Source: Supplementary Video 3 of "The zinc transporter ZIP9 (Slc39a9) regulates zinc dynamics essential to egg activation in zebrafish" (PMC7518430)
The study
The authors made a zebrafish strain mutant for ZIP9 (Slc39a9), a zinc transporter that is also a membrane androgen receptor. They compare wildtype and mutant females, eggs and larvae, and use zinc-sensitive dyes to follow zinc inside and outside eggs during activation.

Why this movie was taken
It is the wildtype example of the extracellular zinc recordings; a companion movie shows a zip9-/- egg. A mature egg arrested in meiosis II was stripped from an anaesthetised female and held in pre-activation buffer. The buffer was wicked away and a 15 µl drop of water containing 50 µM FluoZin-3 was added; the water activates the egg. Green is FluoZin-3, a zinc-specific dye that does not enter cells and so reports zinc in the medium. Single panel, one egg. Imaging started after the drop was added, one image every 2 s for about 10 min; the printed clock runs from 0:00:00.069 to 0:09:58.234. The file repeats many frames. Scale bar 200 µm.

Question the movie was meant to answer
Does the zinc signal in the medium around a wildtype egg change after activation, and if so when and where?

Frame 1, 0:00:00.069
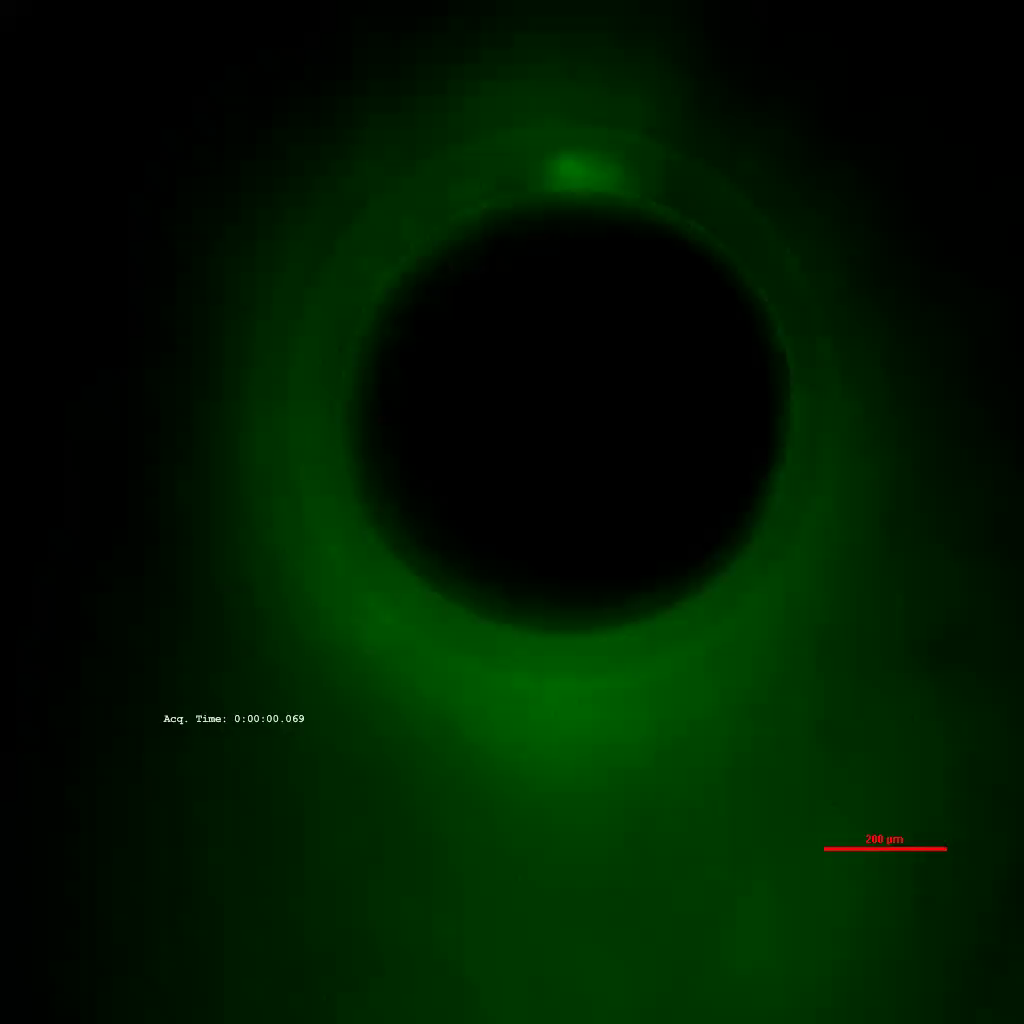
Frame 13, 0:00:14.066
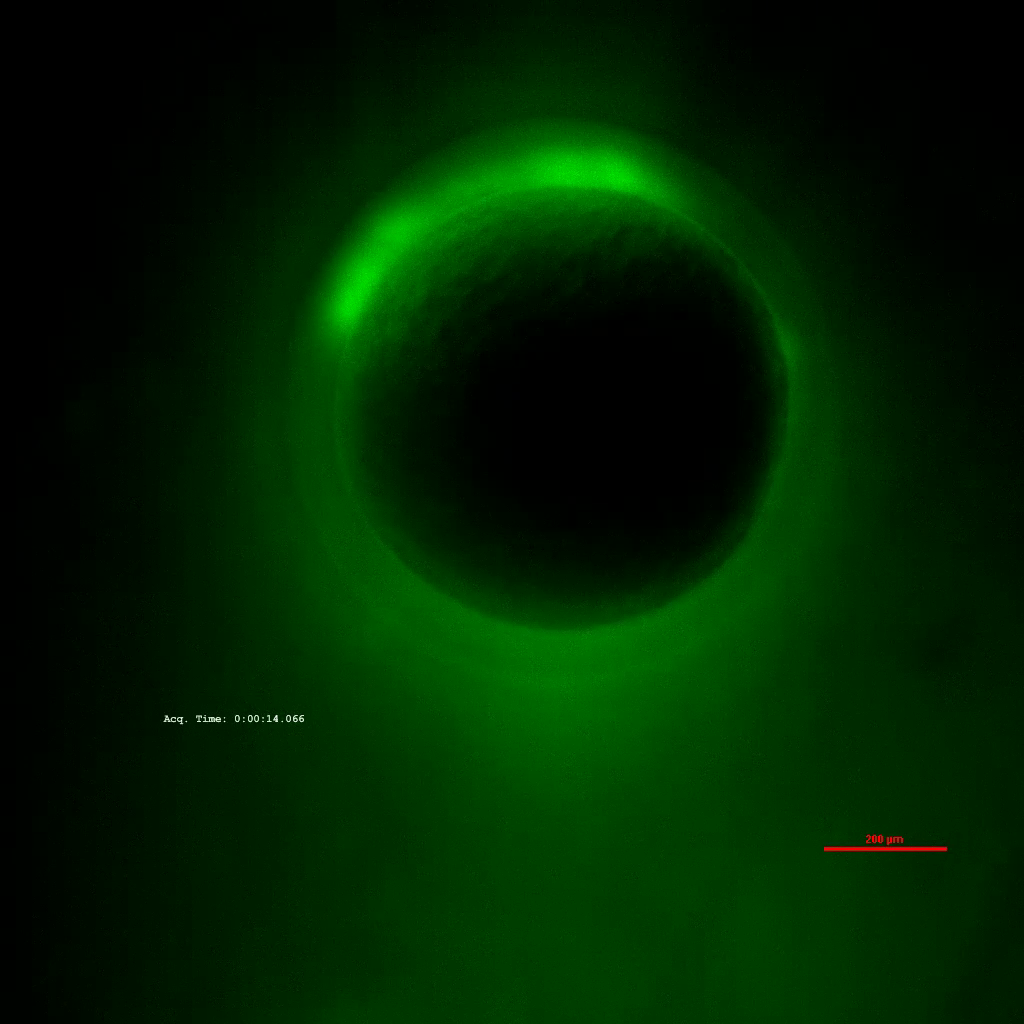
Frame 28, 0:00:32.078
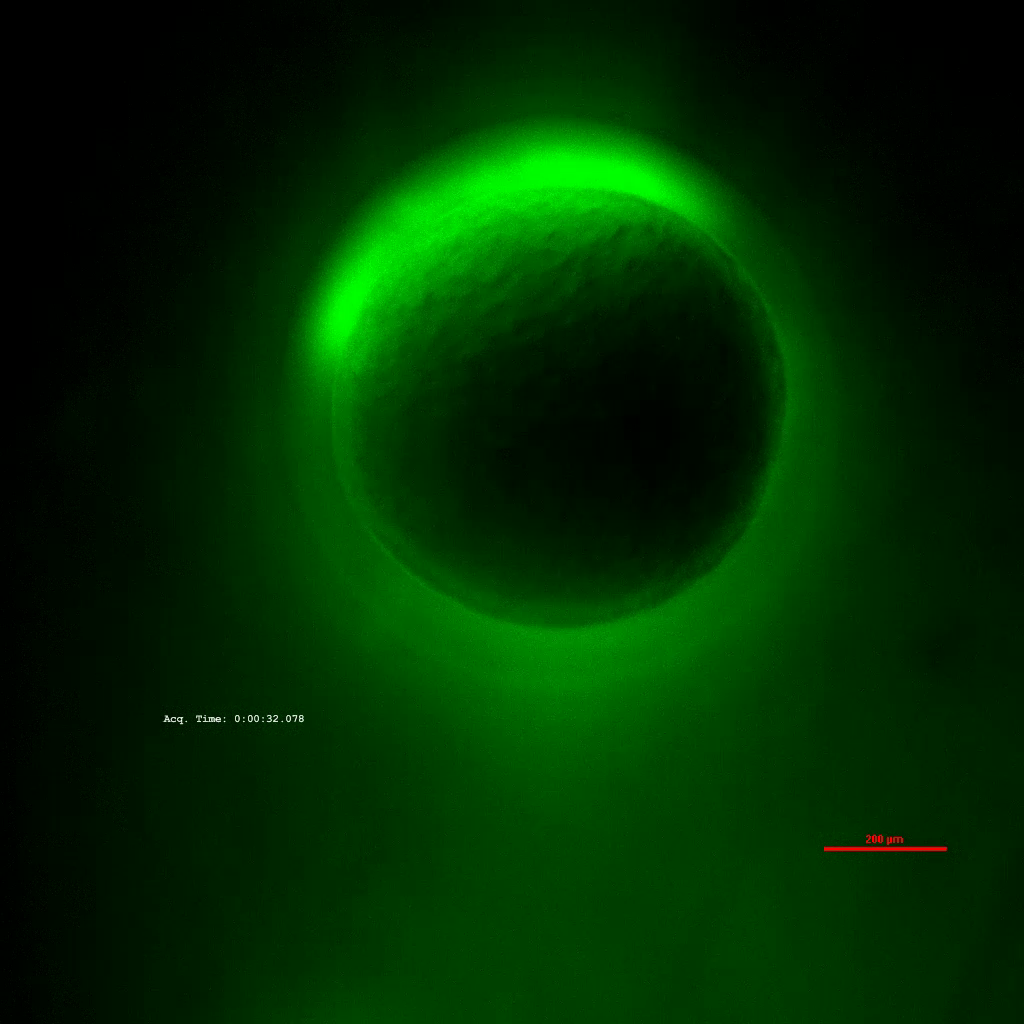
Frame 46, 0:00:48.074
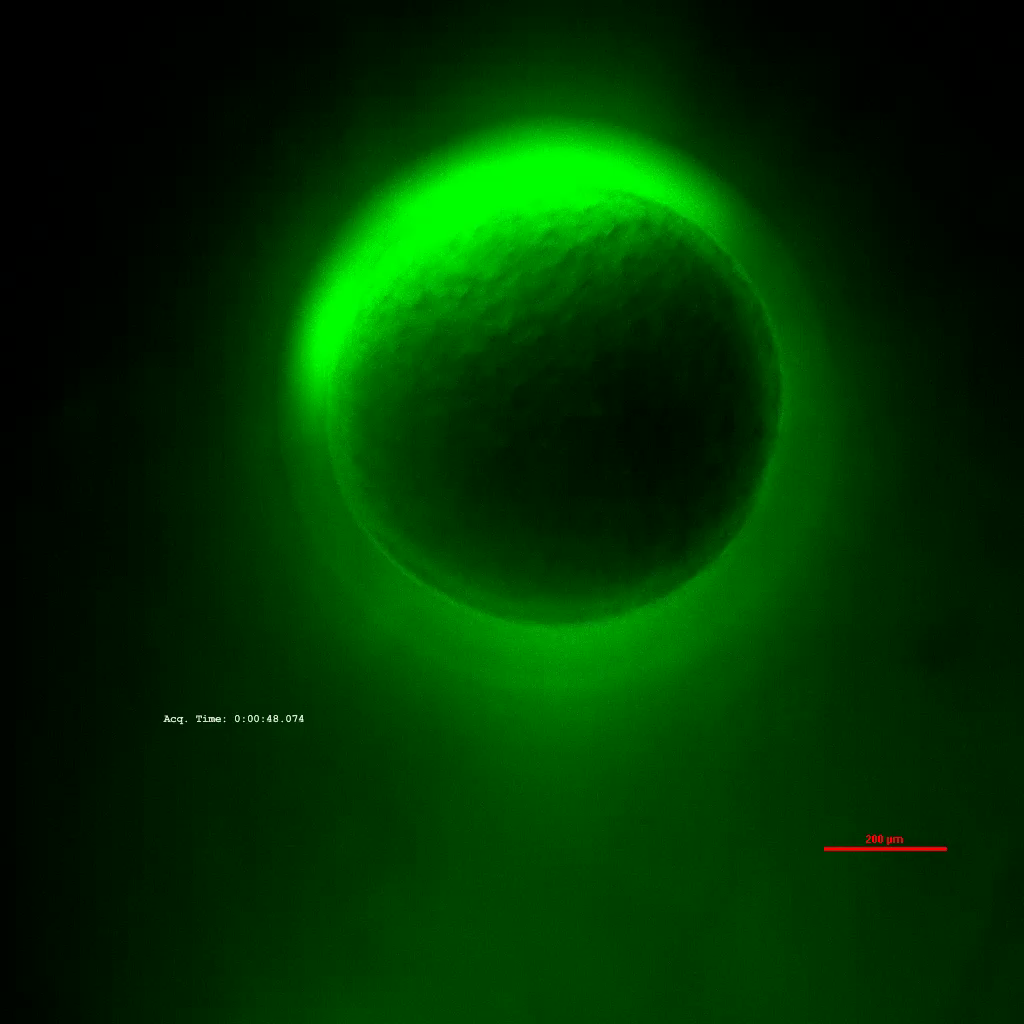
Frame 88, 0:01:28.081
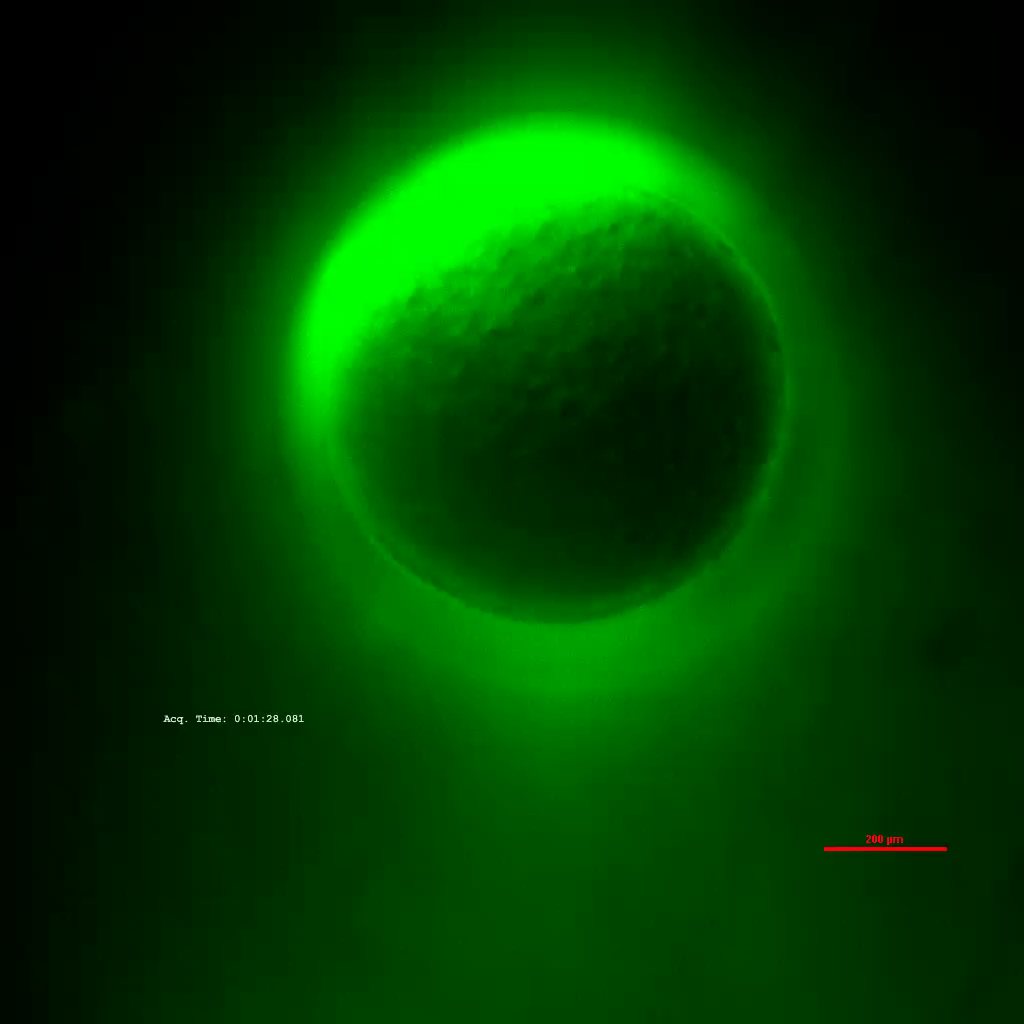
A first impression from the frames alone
Zinc rises on one side, but the chorion lifts on most sides and later. The saturated cap peaks at about 1:30–1:40 and covers about a third of the margin. The chorion scarcely moves until about 1:30, then moves out by a similar 15–20 µm on most sides by 2:14, including far from the cap. If the same granules supplied both zinc and the swelling material, the two might be expected to match more closely in place. Zinc-rich vesicles could be a separate or unevenly placed population. Alternatively, the swelling material could spread and hydrate slowly, making lifting uniform and late.

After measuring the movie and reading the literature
In one egg, one-sided zinc, broader chorion lift
In one water-activated zebrafish egg the zinc signal is strongest on one side while the egg's shell moves outward on most sides about a minute later, but a wide gap under the shell was already there in the first frame and a second egg did not repeat the even lift, so nothing here shows separate granules for zinc and swelling.

What cannot be tested comes first. Deciding whether zinc and swelling material come from different granules needs a granule marker, transmitted light and imaging from before water contact. These files have none, so cause is untested.

When a fish egg meets water, vesicles beneath its surface empty under the chorion, which lifts. In this one wildtype egg, zinc signal forms a saturated cap reaching 98 degrees, about 27% of the margin, by 80 s. Outside the cap, fitted chorion radius stays near 250 px until about 85 s, then grows by 17-20 um by 2:14. From 60 to 134 s the boundary moves 13-23 um at the cap and 5-18 um elsewhere: broad, but not shown to be equal. Some single-sector tracks move 11-23 um before 84 s, against a strictly late start. Far sectors brighten 1.7-2.2-fold, which could be zinc or scattered light.

The timing claim needs correcting. The outer ring is already in frame 1 (score 23.4, null at most 1.9), confirmed with a circle from other frames, and it joins the late chorion. A gap of very roughly 70-90 um therefore preceded the main zinc signal. Imaging began after the drop was added, so the first lifting was not recorded and the late movement is a continuation.

The other wildtype movie repeats the one-sided zinc (2 of 2 in all; FWHM 41 degrees at 50 s, 172 at 299 s) but not the even outward lift (1 of 2 in all). There the shell moves out mainly near the pole, and the far gap forms by cell retraction. That far gap holds weak dye signal from about 120 s with none beyond the chorion, so zinc and gap are not cleanly separated. By eye, the mutant opens a local gap away from its brightest zinc. Both results weaken a simple even-pressure account.

My best explanation, about 45%, remains ordinary: release strongest near the animal pole, shell lifted through a connected fluid layer, with activation under way before the first frame. Dye entry at the micropyle (about 20%; Supp. Fig. 6B), lift that follows zinc but is masked (about 20%) and a separate zinc-rich granule population (about 12%) remain open.

The source paper already reports the asymmetric signal and assigns it to the animal pole. In Xenopus, zinc and envelope lifting coincide, and lifting survives zinc chelation. What is left as new is a sector measurement in one egg and the gap at frame 1. Interest is low.

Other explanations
1. Dye-access artefact: zinc is wider, but FluoZin-3 enters the existing gap first on one side, e.g. at the micropyle. FOR: small first spot in frame 1; Supp. Fig. 6B bright spot at the micropyle; pre-existing gap. AGAINST: in Movie 5 the plume spreads outward from the pole into the medium. Untested. About 0.2. 2. Early exocytosis and lifting missed before imaging: FOR gap at frame 1 and imaging started after the drop. AGAINST: the large zinc signal still comes after frame 1. Likely a contributor, about 0.7 on its own (overlaps the others). 3. Separate or unevenly placed zinc-rich granules: FOR the place mismatch in 1 egg; Fig. 4A shows not every brightfield vesicle green, but AM-dye loading could do that; the mutant's local gap away from brightest zinc (by eye). AGAINST: Movie 5 shell moves out most near the zinc pole; Xenopus zinc and lifting coincide. About 0.12. 4. Lift does follow zinc locally, hidden by saturation and by the missed start: FOR somewhat larger cap movement in Movie 3, Movie 5 pole-biased movement. AGAINST: clear movement in sectors far from the cap. About 0.2. 5. Drift or focus alone: disfavoured for 60-134 s because fitted radius grows; a focus change is not excluded. About 0.03.

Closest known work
Nearest opened: PMC7518430 (source): same asymmetric zinc near the animal pole; no chorion kinetics found. Next, PMC7423145 (opened, passages): Xenopus zinc release coincides with envelope lifting, lifting persists with zinc chelated by TPEN; zebrafish eggs release zinc on hydration (6 of 7); no sector-wise chorion measure in the zebrafish passages read. PMC11821946 (opened, passages): review, granule exocytosis fills the perivitelline space and elevates the chorion. Left as new: only the sector-by-sector chorion measurement and the gap at frame 1 in one egg. Abstracts only, not opened: PMC10284390, PMC13079451, PMC12173237, PMC7055395.

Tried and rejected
Fixed-centre kymographs mislead after 150-200 s because of drift, so circles were fitted (first attempt failed on a missing frame; done). Single-profile peak lists were too noisy in both movies; mean profiles replaced them for Movie 5. Ring score is at or below null around 199, 306 and 339 s, so those radii are guided, not independent; sector tracks in a check are guided too. Frame-1 ring as fitting artefact: tested with a circle from other frames, rejected. Vesicle loss by sector in Movies 1 and 2 was computed but the printout was truncated, so not used. Mutant gap was not measured, only viewed. Searches found no lectin-based two-population or sector-wise lifting study; older closed literature was not reachable.

